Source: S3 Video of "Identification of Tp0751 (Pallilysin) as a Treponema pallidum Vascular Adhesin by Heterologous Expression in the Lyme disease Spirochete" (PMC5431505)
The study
The syphilis spirochete Treponema pallidum cannot be cultured continuously, so the authors put its surface protein Tp0751 into a non-infectious, adhesion-attenuated strain of the Lyme disease spirochete Borrelia burgdorferi and test how the bacteria behave on endothelium under flow.

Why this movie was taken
It is one of three representative flow chamber films (S1 to S3). GFP-expressing B. burgdorferi (green) are perfused over a monolayer of primary human umbilical vein endothelial cells, labelled with CellMask Deep Red membrane dye (presumably the red channel), at 1 dyn/cm2, a shear stress typical of postcapillary venules. The file does not name the strain; from the order it is probably the Tp0751-expressing one, but the parent, a strain expressing the Borrelia adhesin BBK32, and an infectious strain were also tested. Single panel, spinning disk confocal, 25x lens, acquired at about 15 frames per second; the printed clock starts at 0 and ends just under 2 min. The scale bar label is not legible.

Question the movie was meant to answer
How do these bacteria move over the endothelial surface under flow, and do any of them interact with it?

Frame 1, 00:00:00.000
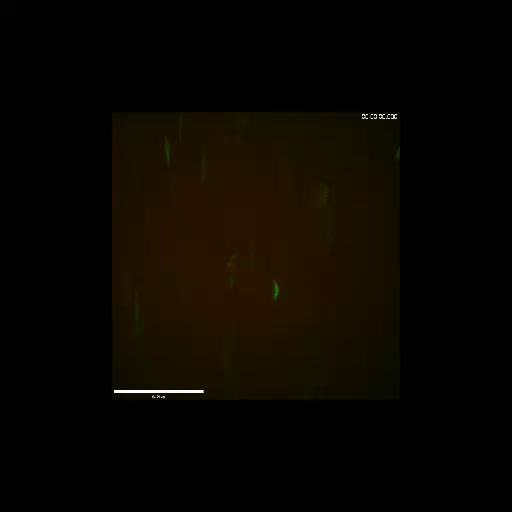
The system is a model vessel wall: a monolayer of human endothelial cells with spirochetes carried over it by flow. *B. burgdorferi* is a long, thin cell driven by flagella enclosed in its periplasm, but at this shear the fluid probably dominates its travel. Fluid speed falls toward the wall, so at 1 dyn/cm2, in a medium of roughly water's viscosity, a cell about a micrometre above the endothelium should drift at around 100 µm/s. To stay, it needs surface adhesins that bind the endothelium fast enough and hold against drag. In other work BBK32, a fibronectin-binding protein, lets *Borrelia* do this; the experiment asks whether Tp0751 can give an adhesion-attenuated strain a similar ability.

At the start most bacteria appear to be in transit. Several GFP-labelled cells are drawn into faint streaks along one shared axis, as expected if the flow carries them a body length or so during an exposure; the faintest probably lie above the focal plane. One cell near the middle of the field is brighter, shorter and bent, so it may be slower and nearer the endothelium, but a single frame cannot show attachment. The CellMask signal is too diffuse to resolve endothelial borders, so contact sites cannot be assigned to junctions.

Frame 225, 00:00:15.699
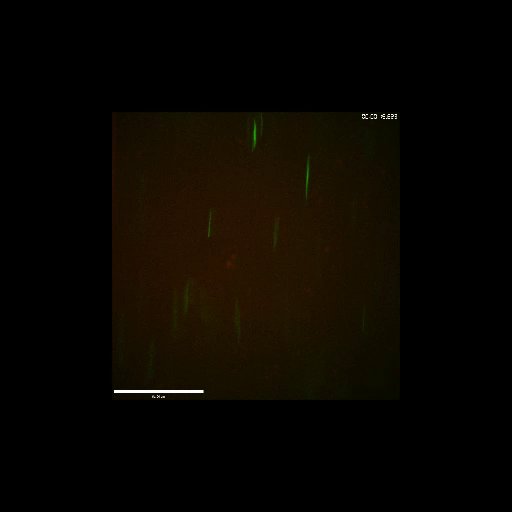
The flow is carrying nearly every spirochete straight through, but one cell is briefly caught. Near 7.8 s a GFP-labelled cell appears as a sharp arc lying across the flow. At 8.0 s its crest is in almost the same place, while one arm has swung downstream, as if the body were hinged on a held part. Smears in its lane just before and after, probably the same cell, show that it arrived and left moving. The stop lasted at least about 0.2 s and less than 0.6 s. Near-wall drift alone should not halt a cell so completely, so a short-lived bond is likely, though snagging on surface relief is possible. In mouse venules, such attach-and-release contacts are the commonest *Borrelia* interaction (PMC2542414).

The other bacteria are in transit. A typical cell covers about 1.4 scale-bar lengths in 0.2 s, while the CellMask-positive spots, probably membrane clusters on the endothelium, stay fixed. Some cells leave narrow streaks along the flow; others leave broad, slanted smears, probably because an oblique body sweeps a wider band during the exposure. Shear is expected to turn long cells this way without any adhesion.

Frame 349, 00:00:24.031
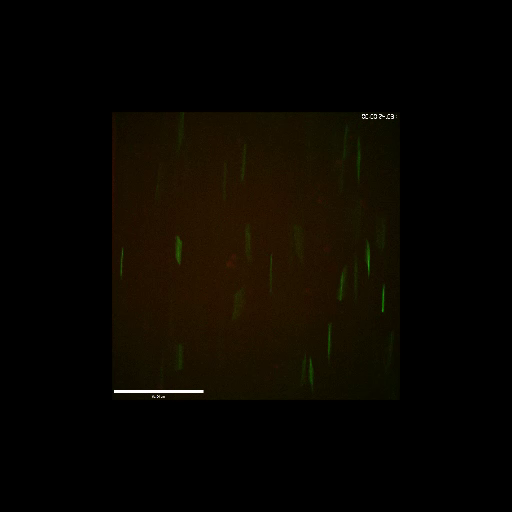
The flow is still sweeping spirochetes past the endothelium, with no visible sign of capture. About twice as many GFP-labelled cells are in view as at 15.7 s, but the count dips to a handful in between. Swings of this size are what independent cells arriving at random would give, so they need neither uneven delivery nor build-up on the wall. Across samples 0.2 s apart, most cells have gone on by more than a body length, while the CellMask-positive spots stay put.

Bright, short streaks coexist with long, faint ones. Because fluid speed rises with height, a cell near the wall should travel less during an exposure and spread its GFP over a shorter path. Focus, body length and tilt also affect this, so the short streaks are only candidates for near-wall cells, and slow drift there need not involve an adhesin.

A diffuse GFP-channel glow also appears for a single sample near 16.2 s and again, more faintly, near 21.7 s. It is probably a bright clump of bacteria carried high above the focal plane, since it leaves nothing behind.

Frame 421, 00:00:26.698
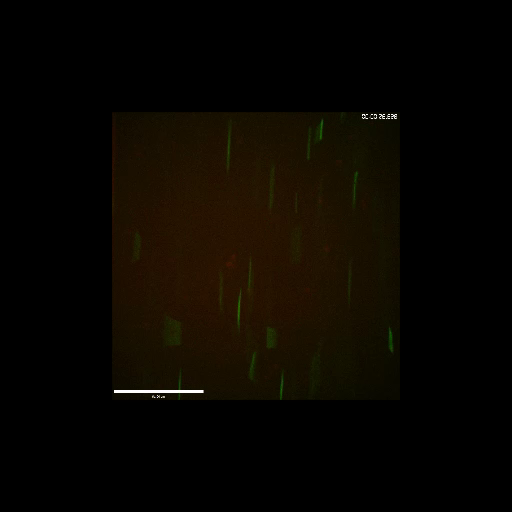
The flow is still clearing spirochetes from the endothelial surface, with no sustained capture visible. Across samples about 0.8 s apart (I read the printed clock as about 28.8 s, not 26.7), no GFP-labelled cell keeps its place. Short, bright cells appear beside the fixed central CellMask spots twice, but the site is empty between, so these are probably separate passages. A hold of roughly 1.6 s would have spanned two samples; shorter catches could still be missed. Bacterial numbers fall to a handful and recover, as random arrivals of independent cells would.

Two spirochetes now leave broad, nearly rectangular smears, as expected from long cells lying across the flow and moving throughout the exposure. In other work, slender bodies in shear mostly align with the flow but can flip, or roll while lying across it; these cells may be doing the same passively. Spreading GFP over such an area also dims it, so my earlier reading of faint cells as above the focal plane was too simple.

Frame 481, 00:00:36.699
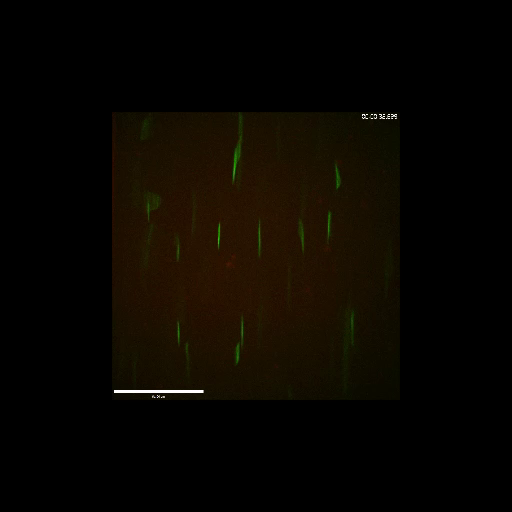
Flow still removes the spirochetes faster than the endothelium visibly holds them. The printed clock reads about 32.8 s, so this interval is about 4 s, sampled every 0.7 s. No GFP-labelled cell keeps its place while the CellMask spots stay fixed, so a hold of about 1.3 s should have shown. The area upstream of the central spots nearly empties, then several bright, short streaks arrive together. These are new arrivals, and whether any of them pauses cannot be judged yet.

Some cells now leave wedge-shaped or bent smears rather than parallel-sided ones. They may be turning during the exposure: at a shear rate near 100 per second (assuming water-like viscosity), a passive flip should take tens of milliseconds, within one frame at this rate. A curved body, flagellar bending or two overlapping cells could look similar, so these shapes are not evidence of tethering by one end.

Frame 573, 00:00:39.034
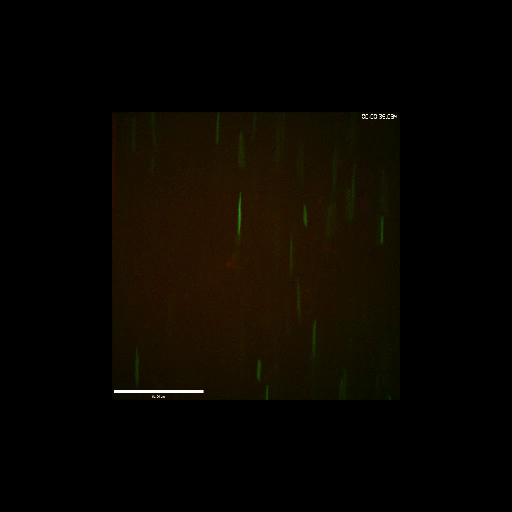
The flow still carries every spirochete past without visible capture, and numbers rise and fall twice, no more than random arrival would give. By the printed clock this interval is about 6 s. No GFP-labelled cell keeps its place beside the fixed CellMask spots across samples 0.2 s apart.

The bacteria share a fairly uniform speed. Many repeat along their lanes about 1.4 scale-bar lengths farther on after 0.2 s, or roughly seven bar lengths per second. If the bar is 50–100 µm, that is about 350–700 µm/s, the expected drift several micrometres above the endothelium, where an adhesin could not reach. A cell lying across the flow agrees: its rectangular smear is nearly as long in the flow direction as it is wide, so it was swept along freely throughout the exposure.

One compact cell, near 34.6 s, is slower. It can be followed through three samples in one lane, at about three bar lengths per second, less than half the usual speed and without a pause. It was probably in slower fluid nearer the wall; near-wall drift without binding is sufficient.

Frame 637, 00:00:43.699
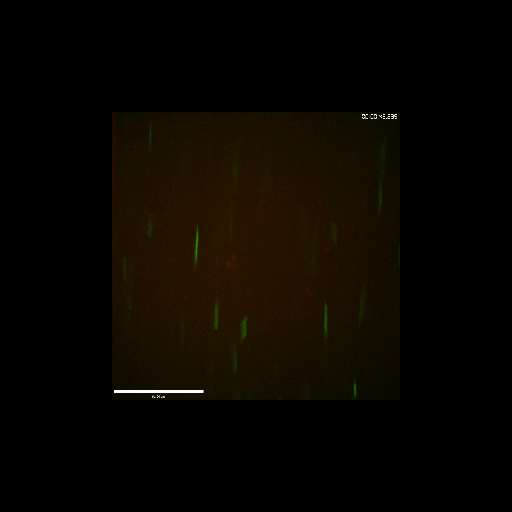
The flow is still sweeping spirochetes over the endothelium, with no sustained capture visible. The printed clock reads about 43.2 s, so this interval is about 4 s. No GFP-labelled cell keeps its place while the CellMask spots stay fixed. Several cells gather just beside the central spots, then are gone by the next sample 0.6–0.8 s later, and a later group crosses one flank while the opposite half nearly empties. With about ten independent cells in view, such groupings are expected by chance, and at roughly seven scale-bar lengths per second each cell crosses the whole field in about half a second.

One bright, compact cell now leaves a slanted parallelogram. Its oblique ends probably record the body's tilt and its straight sides the travel in one exposure. Those sides are longer than the ends, so this cell was moving freely: bright and compact need not mean slow. Conversely, a narrow streak adds body length to travel, so I leaned too heavily on streak length as a speed guide. Briefly slowed, flow-aligned cells could still go unrecognised.

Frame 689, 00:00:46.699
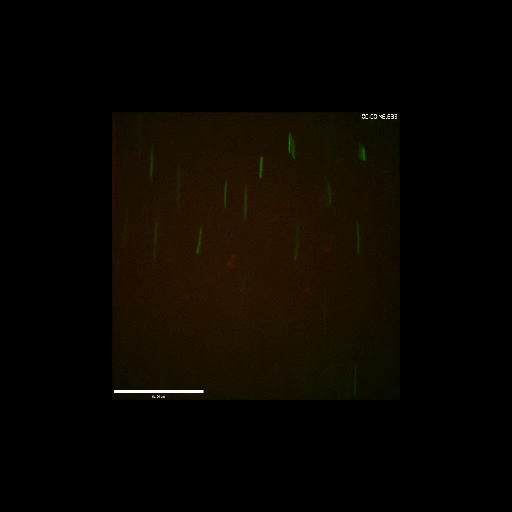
The flow is still carrying the spirochetes past the endothelium without visible capture. By the printed clock this interval is about 3.6 s, sampled every 0.6 s. No GFP-labelled cell keeps its place beside the fixed CellMask spots, so a hold of about 1.2 s should have shown. One streak lies almost where another did at the start, but that site was empty in between, so these are probably two passing cells. Most bacteria now occupy one half of the field along the flow axis; with about a dozen cells in view this can arise by chance.

Two bright cells at that end leave slanted smears with one intense edge. *B. burgdorferi* has a flat-wave body, so a flow-aligned stretch probably overlaps its own path and concentrates GFP there, while an oblique stretch spreads it. Turning during the exposure could look similar. Neither requires a tethered end: a firmly held cell should show its sharp, wavy outline, and none does.

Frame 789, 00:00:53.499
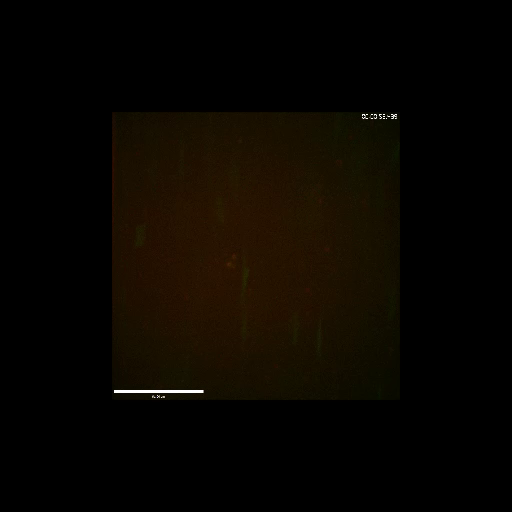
Fewer spirochetes are now crossing the focal zone, and this lull is a useful test of retention. About a dozen GFP-labelled cells, many bright, crossed near 48.8 s; by 53.4 s only a few faint smears remain. Numbers have been sinking steadily over several seconds, unlike the quick random swings earlier, so fewer bacteria are probably being delivered. The endothelium shows no stationary, sharp-outlined bacterium, so none of the cells delivered over the past 53 s has stayed in this field. Briefer catches followed by release remain possible.

The central CellMask spots keep their contrast and sharpness, arguing against focus drift as the cause. Whether the remaining bacteria pass higher up cannot be told from dimness alone, since tilt and sweep also spread the GFP. One long, faint streak beside those spots widens towards its upstream end; this could be a cell turning during the exposure or two cells in line, and does not indicate tethering.

Near 49.7 s a diffuse GFP-channel glow, drawn out along the flow, lasts a single sample. It is probably a bright clump passing well above focus.

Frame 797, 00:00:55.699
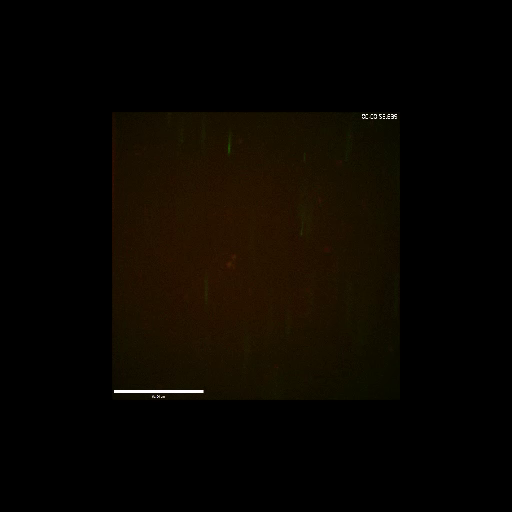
The flow is still moving every spirochete along the endothelium, and now probably carries a large object high above it. By the printed clock only about 0.4 s passes (I read 53.4 to 53.8 s, not 55.7). Midway, a diffuse GFP-channel glow spans about half the field, then is gone 0.2 s later while the CellMask spots stay put. This is most likely a bright bacterial clump well above focus, in faster fluid; fluorescent debris is also possible. It is not a mass of cells landing, because none remains.

With samples about 0.2 s apart, no GFP-labelled cell keeps its place, so even a hold of about 0.4 s should have shown, though only in this brief window and less clearly beneath the glow.

One newly visible spirochete has a thin, sharp downstream end and a fanned, faint upstream part. A flow-aligned stretch with the rest oblique or turning would explain this. A momentary pause at one end is also possible, but one frame cannot distinguish them.

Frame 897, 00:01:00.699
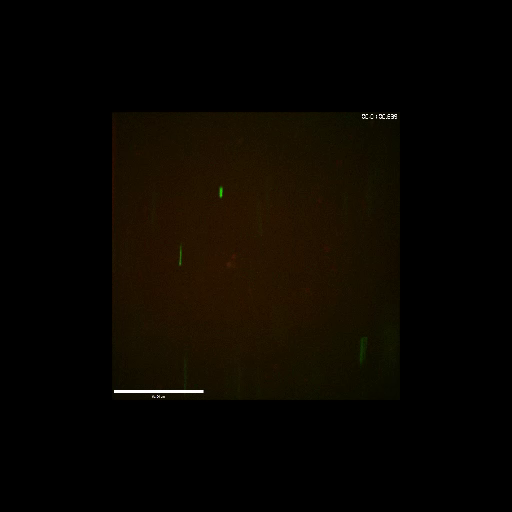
The lull continues: spirochetes still reach the endothelial focal zone at only about half the earlier rate. By the printed clock this interval is about 6.8 s (53.8 to 60.6 s). GFP-labelled cells briefly approach ten near 57–58 s but average about five, and bright ones are scarcer still, while the CellMask spots keep their sharpness. A real drop in delivery therefore fits better than focus drift. No cell keeps its place across samples 0.2 s apart.

Two bright, compact cells can each be followed along their lanes. The first, near 59.5 s, travels about one scale-bar length per 0.2 s, a moderate slowing against the usual 1.4. The second enters near 60.4 s and covers about 0.65 of a bar length in the next 0.2 s, roughly half the usual speed, with a short, unchanged trace. It was probably in slower fluid closer to the wall. A tilted or folded body would help explain the compact shape. It glides rather than stops, so no bond is needed.

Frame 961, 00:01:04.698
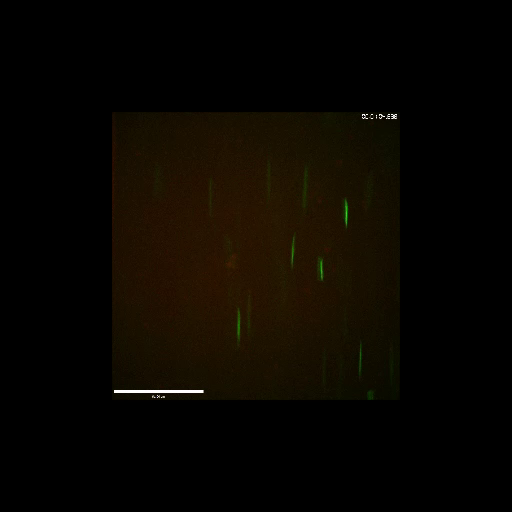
The flow brings bacteria back to the endothelium as the lull ends, and the brightest overhead object so far passes near its start. By the printed clock this interval is about 4 s. Near 60.8 s an intense GFP-channel glow covers one flank, drawn out along the flow over most of the field, and is gone 0.2 s later with the CellMask spots unchanged. This is probably a large bacterial clump well above focus, in faster fluid; fluorescent debris is possible. Nothing remains beneath it. The count of GFP-labelled cells then climbs from about five to more than ten.

The compact cell seen at the end of the last interval glides on down its lane, covering about 0.65 of a scale-bar length in each 0.2 s, until it nears the downstream edge. Its steady speed, about half the usual, points to drift near the wall rather than a catch.

Toward the end, a bright streak lies almost in the lane of a predecessor, slightly displaced along the flow. The predecessor had already moved on downstream in between, so this is a different bacterium, and the near-repeat is no evidence of holding.

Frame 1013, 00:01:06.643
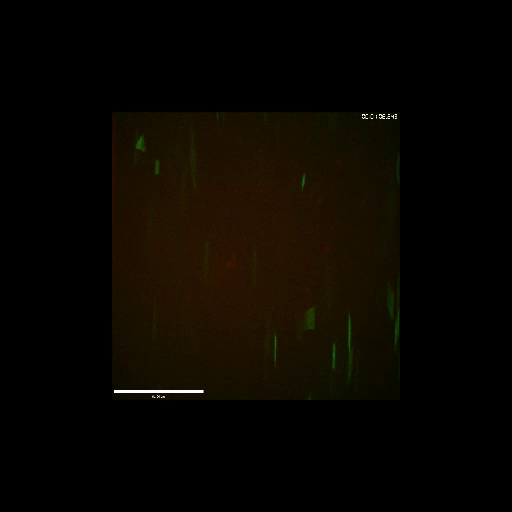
The flow still carries the spirochetes past the endothelium without visible capture. By the printed clock about 3.6 s pass. GFP-labelled cells dip to about half a dozen, then return above ten, as random arrivals would, while the CellMask spots stay fixed.

Another near-repeat shows how misleading position alone can be. Two broad smears 0.6 s apart nearly coincide, but each width suggests a cell sweeping forward during its exposure, so these are probably different bacteria in one lane.

One bright cell, near 65–66 s, leaves a trace roughly a quarter the length of typical streaks and equally narrow. A flat, full-length spirochete would not fit, so it was probably tilted out of the focal plane, or a short cell or fragment. It can be followed along one lane for 0.8 s, moving about three scale-bar lengths per second and slowing to a little over two, against about seven for most cells. It is therefore a genuine slow mover, probably sinking toward the wall where fluid is slower. A gentle slowing without a stop does not require binding.

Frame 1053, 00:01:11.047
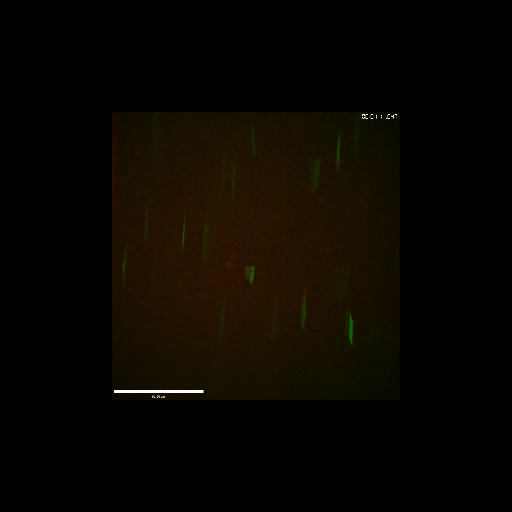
The flow again carries every spirochete past the endothelium without visible capture. By the printed clock about 2.8 s pass (I read 68.2 to 71.0 s). No GFP-labelled cell keeps its place beside the fixed CellMask spots. Bacteria thin to a handful near 70.4 s, then exceed ten 0.6 s later, a swing that random arrival of fast cells would produce.

During that dip, one intensely bright cell leaves a trace only about a third to a half as long as most sharp streaks. It can be followed through four samples along one lane, covering about 0.7–0.8 of a scale-bar length per 0.2 s, roughly half the usual speed and easing slightly on the way. Its shape changes from streak to slanted patch and back, as a tilting body's would. Drift in slower fluid near the wall would suffice; there is no pause.

The wedge-shaped cell now near the central spots was upstream in the same lane 0.2 s earlier, moving at a similar speed. It is oblique or turning while it travels, so its taper does not mark a tethered end.

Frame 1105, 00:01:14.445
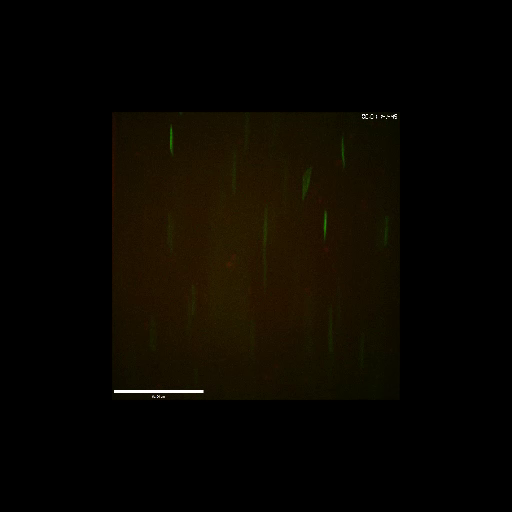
The flow still carries the spirochetes past the endothelium without visible capture, and a large, unfocused object is probably crossing overhead again. By the printed clock about 3.4 s pass, sampled roughly every 0.6 s. No GFP-labelled cell keeps its place beside the fixed CellMask spots, so a hold of about 1.2 s should have shown. The wedge-shaped cell left within one sample; a longer, slanted smear then nearby is offset sideways and probably another bacterium.

A diffuse GFP-channel glow now surrounds the central spots, absent 0.6 s earlier. It is narrower than the glow near 53.6 s and drawn out along the flow, as expected from a clump moving fast above focus. Whether it clears cannot be judged yet. A streak beside it is about twice the usual length: a faster, higher cell, or two in line.

One bright cell, near 73.8 s, left a streak with an intense spot at one end. A pause within the exposure could do this, but so could a tilted body end; the site is empty 0.6 s later.

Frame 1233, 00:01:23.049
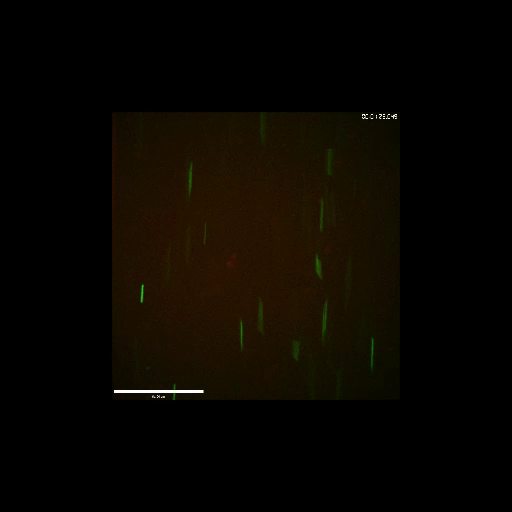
The flow still carries the spirochetes past the endothelium without visible capture, though one very small body moves unusually slowly. By the printed clock about 8.6 s pass. The overhead glow is gone at the first sample, supporting a passing clump. No GFP-labelled cell keeps its place beside the fixed CellMask spots.

Near 81.6 s a compact bright dot lies beside a broad, faint slant. They are separate bodies, because 0.2 s later the dot has moved on alone. It keeps to one lane for more than a second, slowing smoothly from about two scale-bar lengths per second to under one, while most cells cover about seven. The dot is too short for a full-length spirochete lying flat; a fragment, a rounded cell or a debris particle sinking toward the wall would fit. It never stops, so binding is not required.

One very bright cell now leaves a narrow, blunt-ended trace about half the usual streak length. A near-identical cell lay upstream 0.2 s earlier, about 1.4 bar lengths away. If they are the same, this cell moves at the usual speed, so its short trace does not mark it as near the wall.

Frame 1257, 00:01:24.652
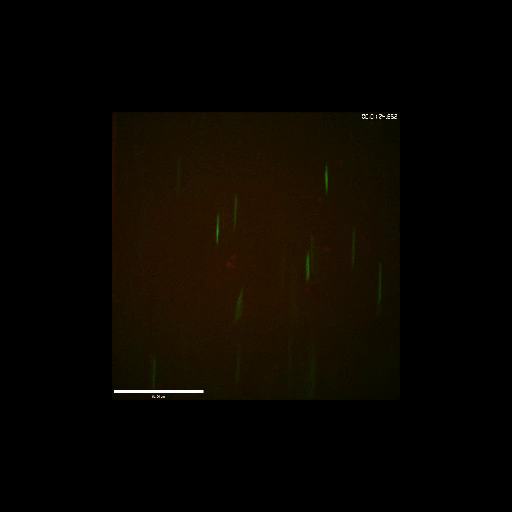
The flow is still carrying the spirochetes past the endothelium, and one cell can be followed for a step. By the printed clock this interval is about 1.6 s. Near 24.1 s past the minute, a very bright, blunt-ended cell appears upstream; 0.2 s later, an almost identical one lies in the same lane, about six trace lengths downstream. It is gone from the field at the end.

So compact, bright cells can be fast. This one covers about 1.5 scale-bar lengths in 0.2 s, close to the typical speed. If the bar is 50–100 µm, it moves at several hundred µm/s, implying it is micrometres above the wall, beyond adhesin reach. A narrow neighbour, if paired correctly, went about a quarter farther, and a second cell in that lane makes the same step. The short trace means the exposure is probably about 30 ms or less, so trace shape alone cannot mark a cell as near the wall; only its displacement between samples can.

No bacterium keeps its place between samples 0.2 s apart.

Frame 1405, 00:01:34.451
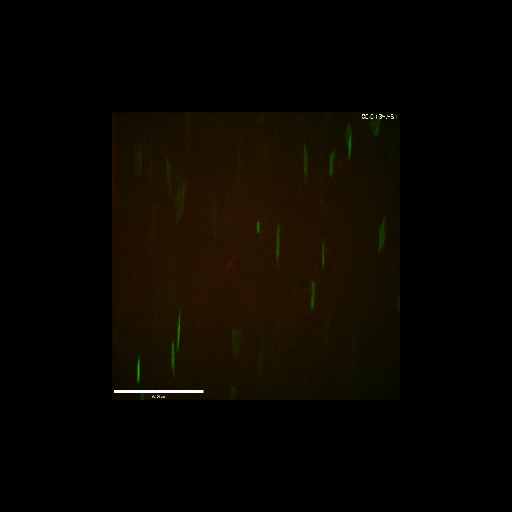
The flow is still sweeping the spirochetes past the endothelium without visible capture. By the printed clock about 9.8 s pass (24.7 to 34.5 s past the minute). No GFP-labelled cell keeps its place beside the fixed CellMask spots. Bacteria thin out near 29.4 s and now number about fifteen, a range that random arrival would give.

One compact cell just downstream of the centre offers a fair speed test, because it also appears upstream in the same lane 0.2 s earlier. It covered about one scale-bar length in that time, roughly two-thirds of the typical distance. It was therefore only moderately slow, probably in fluid somewhat nearer the wall than most, and still moving at hundreds of µm/s if the bar is 50–100 µm. Its short trace made it look slower than it was. Contact is not required. A similar compact cell 1.6 s earlier lay in another lane and is a different bacterium, since each crosses the field in well under a second.

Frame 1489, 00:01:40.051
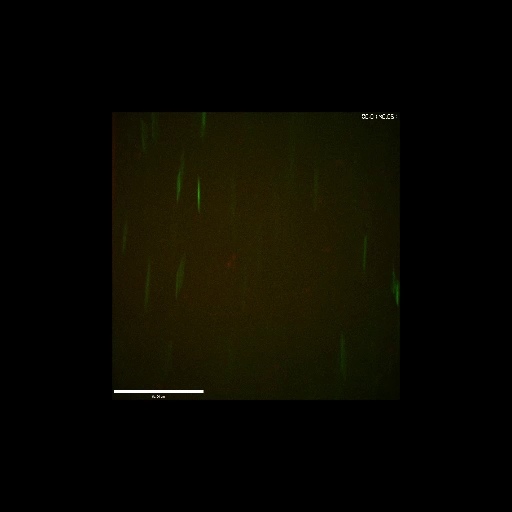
The flow still carries the spirochetes past the endothelium without visible capture, and another large, unfocused object is probably crossing overhead. By the printed clock about 5.6 s pass. No GFP-labelled cell keeps its place beside the fixed CellMask spots across samples 0.2 s apart. The compact cell near the centre left within one sample. Bacteria thin to a handful near 39 s, then number about a dozen.

The GFP-channel glow, absent 0.2 s earlier, now spans the whole field and is strongest toward the centre, while the CellMask signal is unchanged. A bright clump far above focus fits, as near 53.6 s, but a flicker in the GFP excitation could also contribute; whether it clears cannot be judged yet.

Near 38.3 s, one bright cell showed a short, sharp zigzag that might suggest a held body's outline. It was not held: the same compact shape steps down its lane by about 0.8 of a scale-bar length in each 0.2 s, a little over half the usual speed. A bent body drifting in slower fluid would suffice. The similar zigzag now in that flank is another bacterium, since the first had left the field well before.

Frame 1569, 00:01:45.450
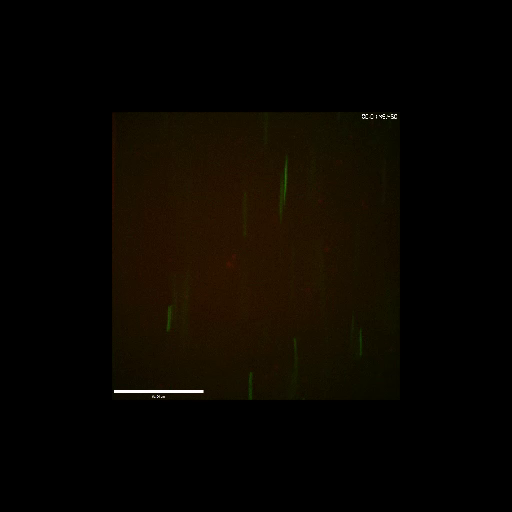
The flow keeps carrying the spirochetes past the endothelium without visible capture. By the printed clock about 5.4 s pass. The overhead glow clears within 0.2 s, leaving no landed cells; a passing clump or an excitation flicker both fit. No GFP-labelled cell stays put beside the fixed CellMask spots.

In the flank where I noted the zigzag, a spindle and later a narrow streak lie in almost the same lane, spaced roughly evenly about a second apart. This could suggest one cell skimming the endothelium, but the lane is empty in many samples between them, and new cells enter it upstream while others leave within a few tenths of a second. These are separate bacteria passing at ordinary speeds, and the even spacing is chance.

Near 1:45.1 an intense GFP-channel glow covers the same flank, drawn out along the flow, and is gone 0.2 s later. Being local and elongated, it cannot be a change in illumination across the field. It is probably another large bacterial clump carried well above focus, though fluorescent debris is possible. No bacteria are left behind on the endothelium beneath it.

